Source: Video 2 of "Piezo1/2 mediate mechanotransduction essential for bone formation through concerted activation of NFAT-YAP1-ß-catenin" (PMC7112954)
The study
The authors remove the mechanosensitive ion channels Piezo1 and Piezo2 from mouse limb or bone-forming cells, and study bone development in the animals and signalling in cultured bone marrow stromal cells (BMSCs). Piezo channels let calcium through.

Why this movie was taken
It tests a chemical stimulus instead of a mechanical one. Yoda1 is a compound that acts on the opening of Piezo1; the methods give 40 µM for calcium imaging. Both panels show primary mouse BMSCs infected with Cre adenovirus, which switches on the calcium sensor GCaMP5G (green, brighter when calcium inside the cell rises). Left, labelled "Wild type": control PC::G5-tdT cells. Right, labelled "Piezo1 KO": Piezo1 fl/fl; PC::G5-tdT cells, in which the same Cre also deletes Piezo1. Widefield fluorescence at about 25°C, one image every 5 s, 60 images; the label gives 300 s in total. The moment Yoda1 was added relative to the first frame is not stated. No scale bar.

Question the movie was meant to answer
How does the calcium signal behave over time in Yoda1-treated cells with and without Piezo1?

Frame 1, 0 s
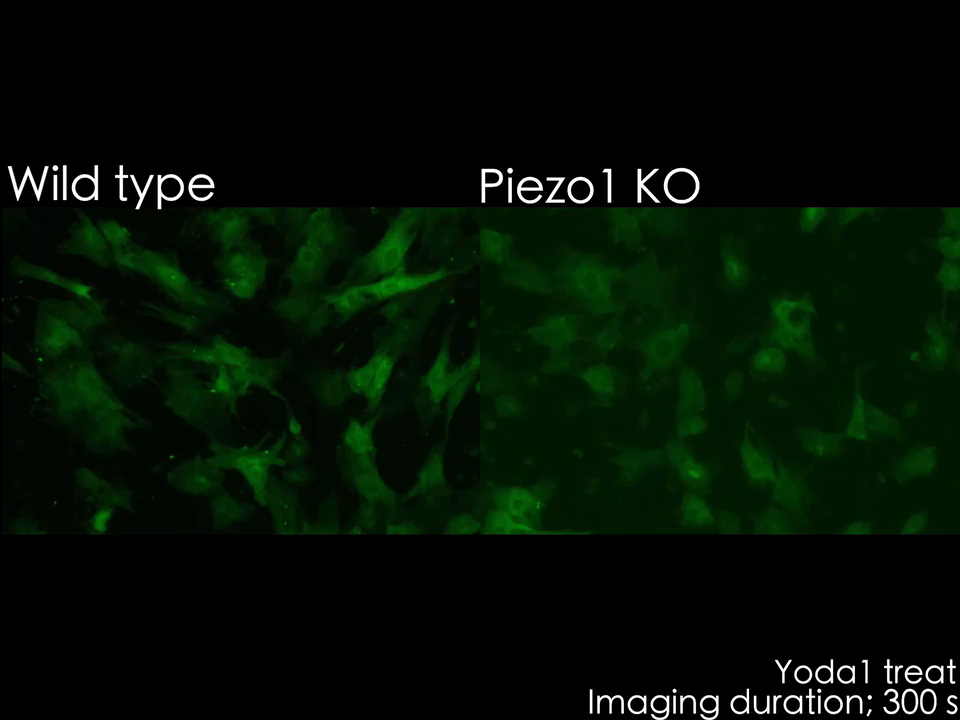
Bone marrow stromal cells are adherent progenitors that can become osteoblasts, and they sense load partly through Piezo1, a trimeric cation channel in the plasma membrane. Resting cells hold cytosolic calcium near 100 nM, against millimolar levels outside, so even brief Piezo1 opening lets calcium rush in; pumps in the plasma membrane and ER then clear it. Yoda1, known from other work to favour the open state of Piezo1 and sensitise it to membrane tension, should expose this pathway without an applied force. Deleting Piezo1 tests whether any response needs that channel, since stromal cells also have other calcium routes, including store release.

At this moment the cells in both cultures appear to be near rest: GCaMP5G is dim to moderate, with no cell standing out as strongly activated. The wild-type cells are spread and spindle-shaped or polygonal, and several show a darker nucleus ringed by sensor, as expected for a mostly cytosolic protein. The knockout cells look smaller and sparser here, though one field cannot tie that to Piezo1 loss. Brightness differences between cells probably reflect sensor expression and thickness as much as calcium, and the higher knockout background prevents comparing resting levels, so each cell's change over time is the useful measure.

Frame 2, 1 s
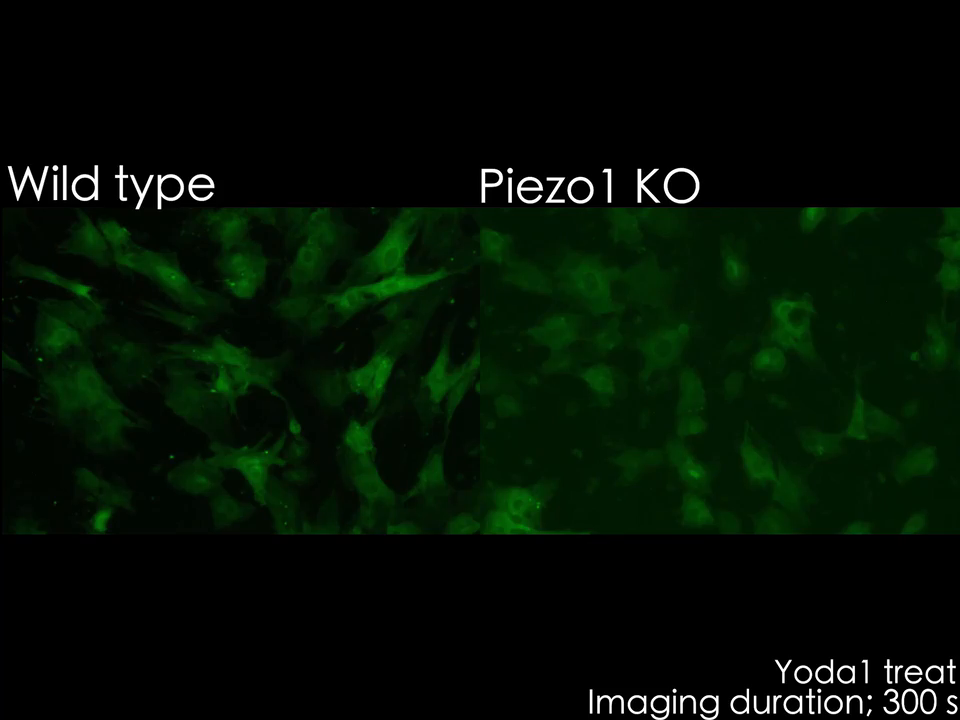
Neither culture shows any calcium change, and none could be seen yet: images were taken every 5 s, so this moment still shows the same measurement as 0 s. The unchanged GCaMP5G signal in both genotypes therefore says nothing about whether calcium entry and extrusion are balanced.

Both cultures remain at the only level that could serve as a baseline. Wild-type cells are dim to moderate, with no bright cell or wave, which suggests that Yoda1 has not yet strongly raised calcium through Piezo1. Whether this image precedes the drug, or catches it before it reaches the membrane, is not stated. If the drug were already acting, part of any rise would be hidden in this first level, so later increases measured from here would be minimum estimates.

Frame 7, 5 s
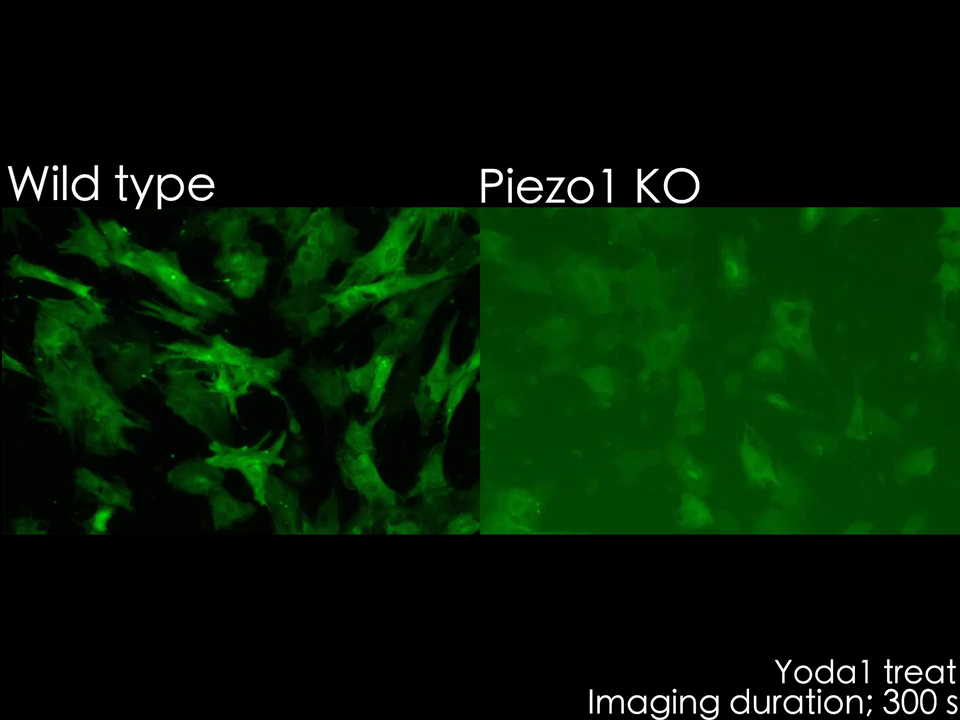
Most wild-type stromal cells now raise their calcium together: GCaMP5G roughly doubles above background, with a typical gain of 1.8-fold, across spread and spindle-shaped bodies and their processes. Entry has outpaced extrusion within one 5 s sampling step. Such near-simultaneous rise in separate cells, without a wave passing between them, fits Yoda1 reaching the whole field and stabilising open Piezo1. Cell edges sharpen too, but better focus mainly redistributes light, while the total from the cells rises by about three quarters. One end of an elongated polygonal cell beside a cell-free gap hardly brightens, although the rest of that cell does.

The knockout culture shows no comparable response. The signal between its cells nearly triples, which intracellular calcium cannot explain; at 40 µM the drug itself may scatter light, since Yoda1 solutions turn opaque above about 20 µM (PMC4456433), though the wild-type field shows no such haze. Above that background, the knockout cells together give slightly less signal than before. A small elongated cell and one other bright cell rise, while several spread cells fall. These individual changes could reflect Piezo1-independent calcium, incomplete deletion or focus.

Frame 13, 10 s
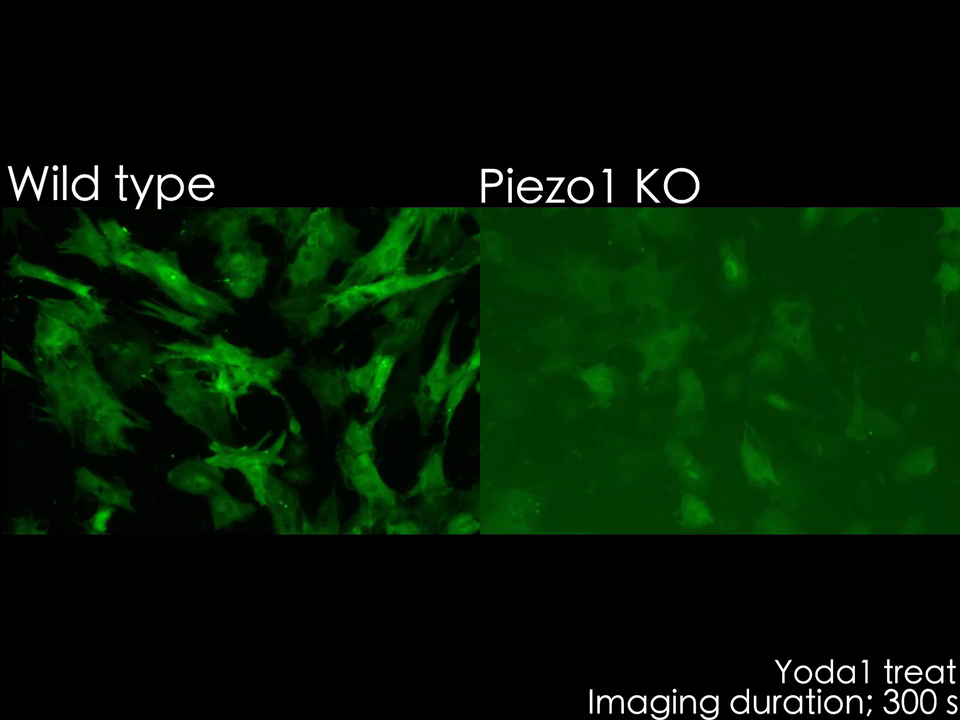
Wild-type cells hold the raised calcium reached at 5 s and some still climb: GCaMP5G over the cells gains about 6% more, and by up to a quarter in a few, including a spread cell and the slow end of the elongated polygonal cell beside the gap. The rise has not collapsed like a brief spike. This fits persistent Piezo1 opening now largely matched by extrusion, with cells reaching their level at different speeds as channel number or pump activity would predict.

Knockout cells diverge individually while the signal between them falls. Measured above that background, a spread cell with a ring of sensor around its nucleus and a cell at the culture's far edge lose about a third of their signal, whereas the compact cell and the stellate cell gain by roughly a third to a half. A falling background cannot move neighbours in opposite directions. Some cells may be clearing calcium admitted or released without Piezo1, and others briefly raising it, perhaps through purinergic signalling or store release. Uneven focus remains possible. Knockout cells therefore may not be calcium-silent, but they show no coordinated rise.

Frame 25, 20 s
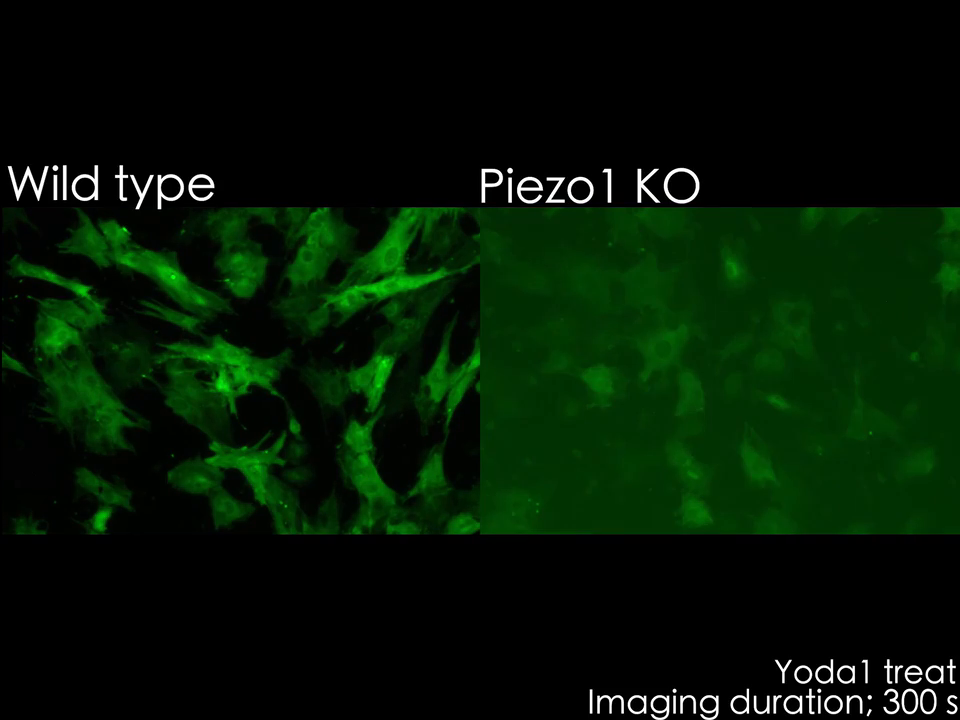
Wild-type cells sustain their raised calcium: GCaMP5G stays at about twice the first level in the spread and spindle-shaped cells, with no spike, wave or oscillation, and most cells reach their highest level about now. Entry and extrusion have settled into a new balance. Yoda1 could sustain this, since in other cells it slows Piezo1 inactivation (PMC4456433). The slow end of the elongated polygonal cell is still catching up with the rest of its body, which a focus step shared by the field would not do.

Knockout cells show no coordinated rise. The signal between them keeps falling, but above it the cells do not fade equally: the stellate and elongated cells hold nearly steady, while the ringed spread cell and the tapered, spindle-shaped cell lose about a fifth. Bleaching should dim comparable cells by similar fractions, so individual clearance of calcium raised without Piezo1 remains plausible, although haze and focus may contribute. The genotypes now differ in a way the movie can show: a held, population-wide rise in one, scattered decline in the other.

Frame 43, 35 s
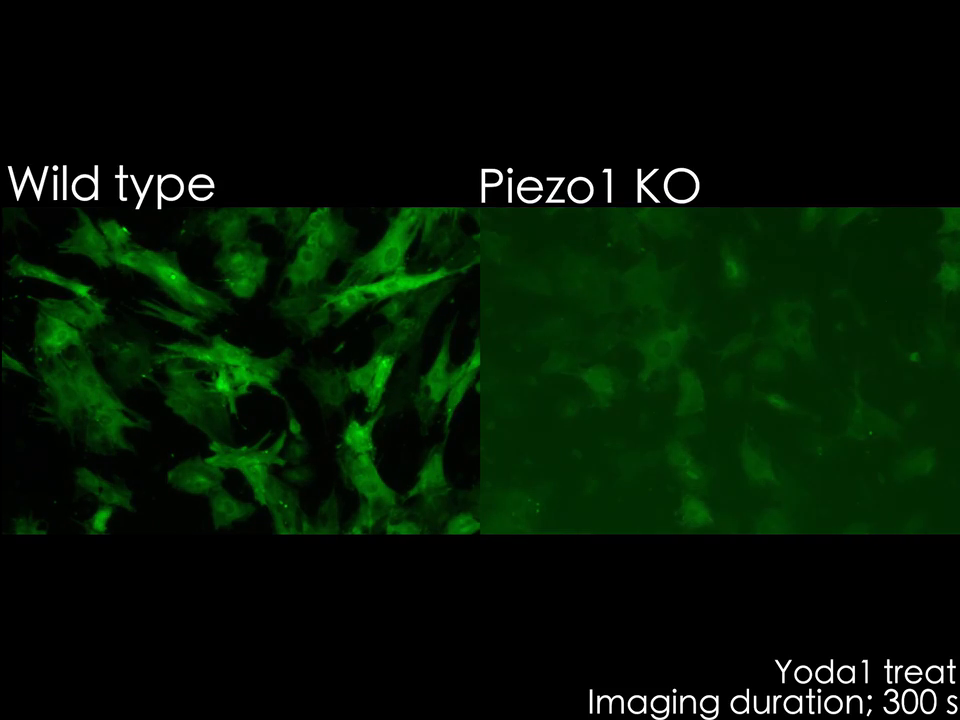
Most wild-type cells keep calcium on the raised plateau, with no spike or wave crossing the culture. One region behaves differently. The end of the elongated polygonal cell beside the cell-free gap, which barely responded at 5 s, keeps brightening, by about a third in this interval, while the rest of the cell stays level. It also becomes compact, with short spikes around its edge. A delayed calcium rise together with local contraction is plausible, but thickening would itself brighten the sensor, and a separate rounded cell lying there cannot be excluded.

Knockout cells again differ from one another. The tapered, spindle-shaped cell loses about another third and a bright cell near the culture's edge also dims, while the stellate and small elongated cells hold. Such unequal decline fits individual cells clearing Piezo1-independent calcium better than bleaching alone. A small compact body near the far edge brightens by about half from 20 s on. It may be a rounded cell raising calcium without Piezo1, or a particle coming into focus. No population-wide rise appears without Piezo1.

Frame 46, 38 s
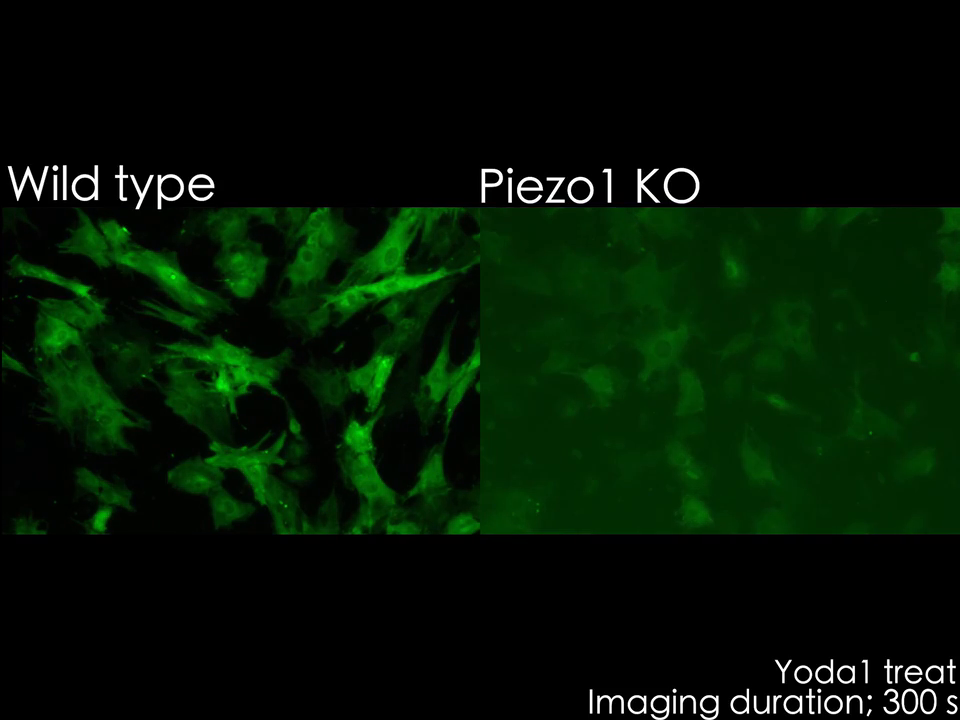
Neither culture changes its calcium here, but this interval cannot show a change: it falls inside one 5 s sampling step, so no new measurement has been made. The wild-type stromal cells remain displayed on their raised plateau, with GCaMP5G about twice the first level in bodies and processes, and the compact, spiky end of the polygonal cell beside the gap is as bright as at 35 s. Whether that end is still rising has to wait for the next image.

The knockout cells likewise show the level already described: the stellate and elongated cells clear above the background, the tapered cell reduced. The stillness is therefore neither evidence for balanced calcium entry and removal nor evidence that the drug has not acted.

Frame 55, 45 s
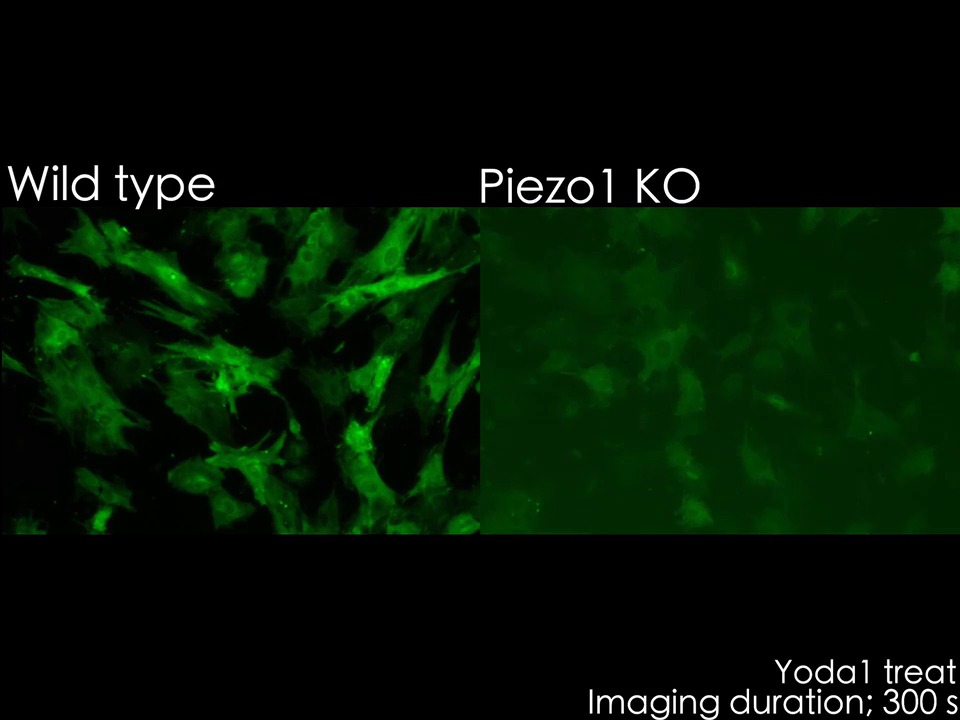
Wild-type stromal cells still hold calcium at about twice its first level: GCaMP5G stays nearly level in the spread and spindle-shaped cells, and no spike or wave appears. The slow end of the polygonal cell beside the gap now levels off after almost doubling since 5 s, and its neighbours have not followed, so whatever delayed it stayed local. A plateau lasting 40 s argues against a single burst of store release and fits continuing entry through Yoda1-bound Piezo1, probably helped by other routes: in human endometrial stromal cells, store-operated entry adds to the Yoda1 response (PMC8998223).

Knockout cells show no coordinated rise. The stellate cell holds, the tapered cell and a bright cell near the culture's edge dim further, and the signal between them keeps falling. The small compact body near the far edge stays brighter than it was at 20 s. Knockout cells therefore change one by one, whereas wild-type cells rose together and stayed raised.

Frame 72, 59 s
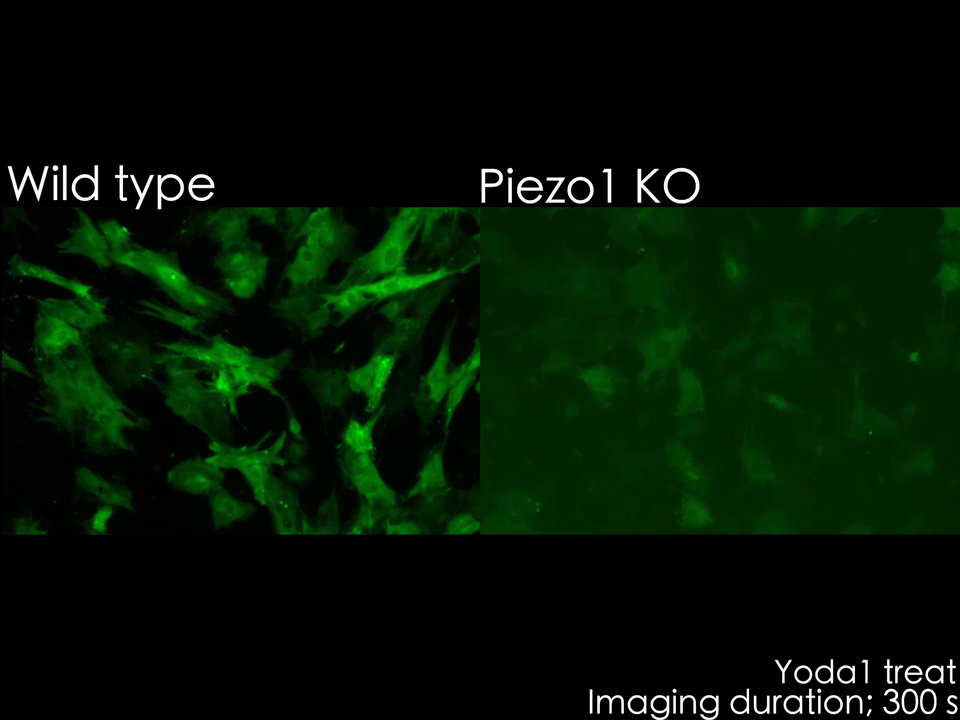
Wild-type stromal cells keep calcium on its plateau through the first minute: GCaMP5G falls by only about 1-2% in this interval, and no cell oscillates or passes a wave to a neighbour. The population rose by 5 s and has held for 50 s. In the same study's fluid-shear recording, wild-type cells also jump within one image but lose most of the rise by about 35 s. A lasting plateau under Yoda1 fits a drug that keeps Piezo1 open while it is present, rather than a stimulus that ends or a channel that inactivates.

Knockout cells show no coordinated rise. The tapered cell is now near a low, steady level, the stellate cell holds, and the compact cell keeps its contrast. Bleaching and fading background probably account for the slow common loss, while the tapered cell's earlier, steeper decline looks more like clearance in that cell. The small compact body near the far edge continues to brighten slightly, without any change in the spread cells around it.

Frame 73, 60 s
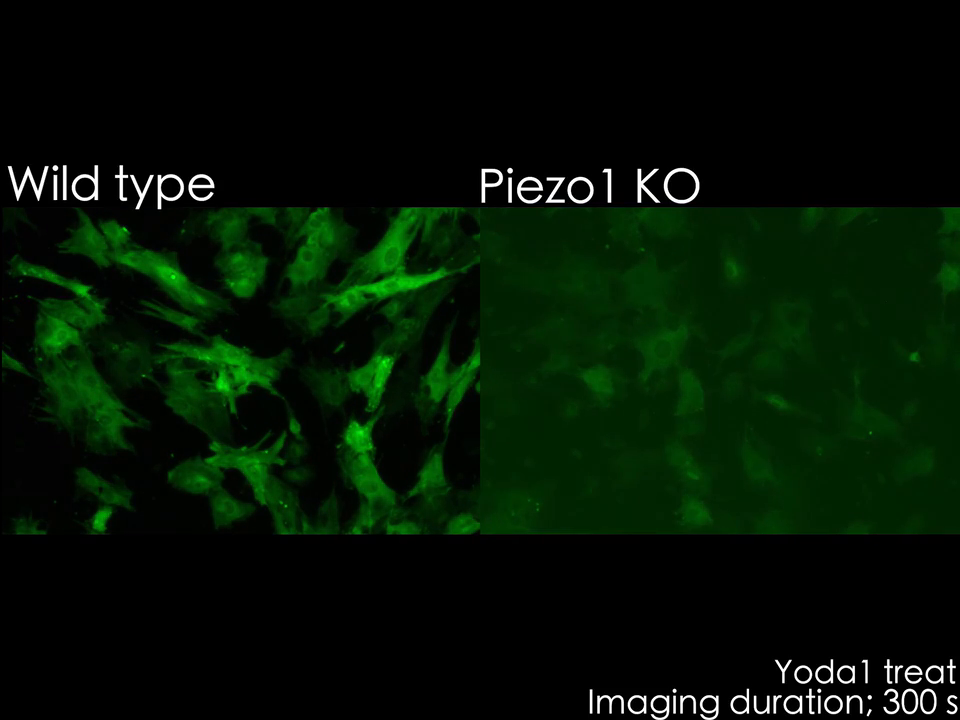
Neither culture visibly changes its calcium at this new image. Wild-type stromal cells remain at about 1.9 times their first GCaMP5G level in bodies and processes, so Piezo1 entry, if it is the source, is still matched by extrusion one minute in. The compact, spiky end of the polygonal cell beside the gap also holds its level.

In the knockout culture, the stellate cell, its compact neighbour and the tapered cells keep their shapes and nearly the same contrast. The differences in the fainter cells are no larger than variation between images. The small compact body near the far edge is about as bright as it gets, some 40% above its brightness at 20-25 s, but it stays isolated. Steadiness in both genotypes now means different things: wild-type cells are steady at a raised level, whereas most knockout cells are steady at or below the level from which they started.

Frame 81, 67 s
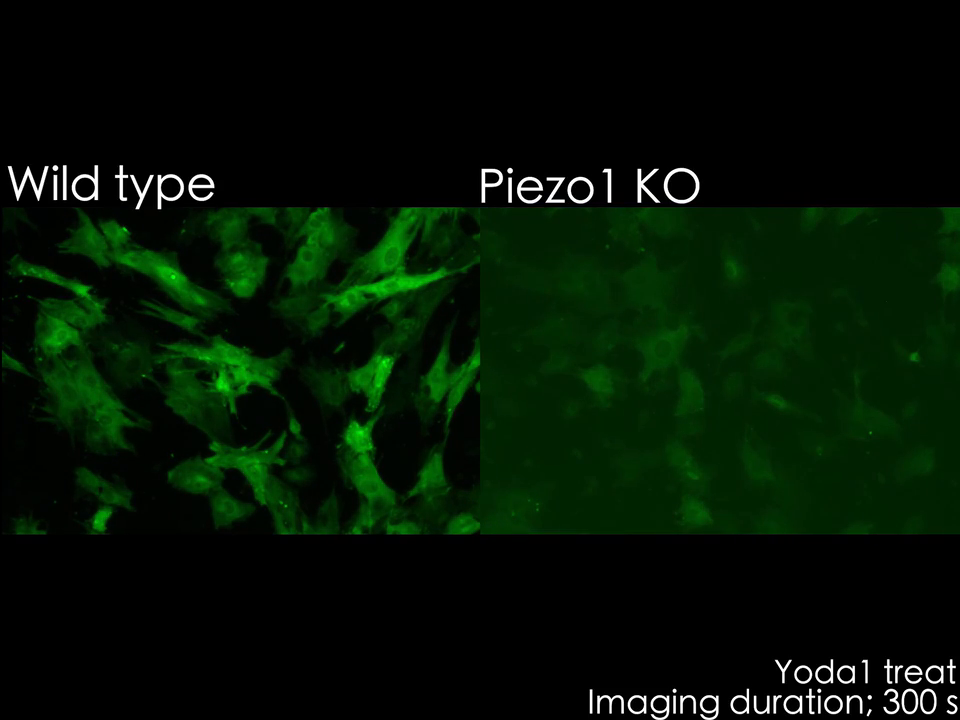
Neither culture shows a new calcium response over these 7 s. Wild-type stromal cells keep GCaMP5G level on the raised plateau, including the spiky end of the polygonal cell beside the gap, so net calcium entry is close to zero even though the total held in the cytosol is well above the first image. If Yoda1 is holding Piezo1 open, the plasma-membrane and ER pumps have balanced it for about a minute without bringing the cells back to rest.

Knockout cells continue a slow, slight dimming of about 3%. The stellate cell, its compact neighbour and the tapered cells lose a little signal with no abrupt drop or rebound, and the sensor ring around the stellate cell's nucleus remains, so that cell probably retains its cytosolic sensor. Bleaching and a fading background explain this shared part well. The small compact body near the far edge stays bright. No knockout plateau above the starting level has appeared across the population.

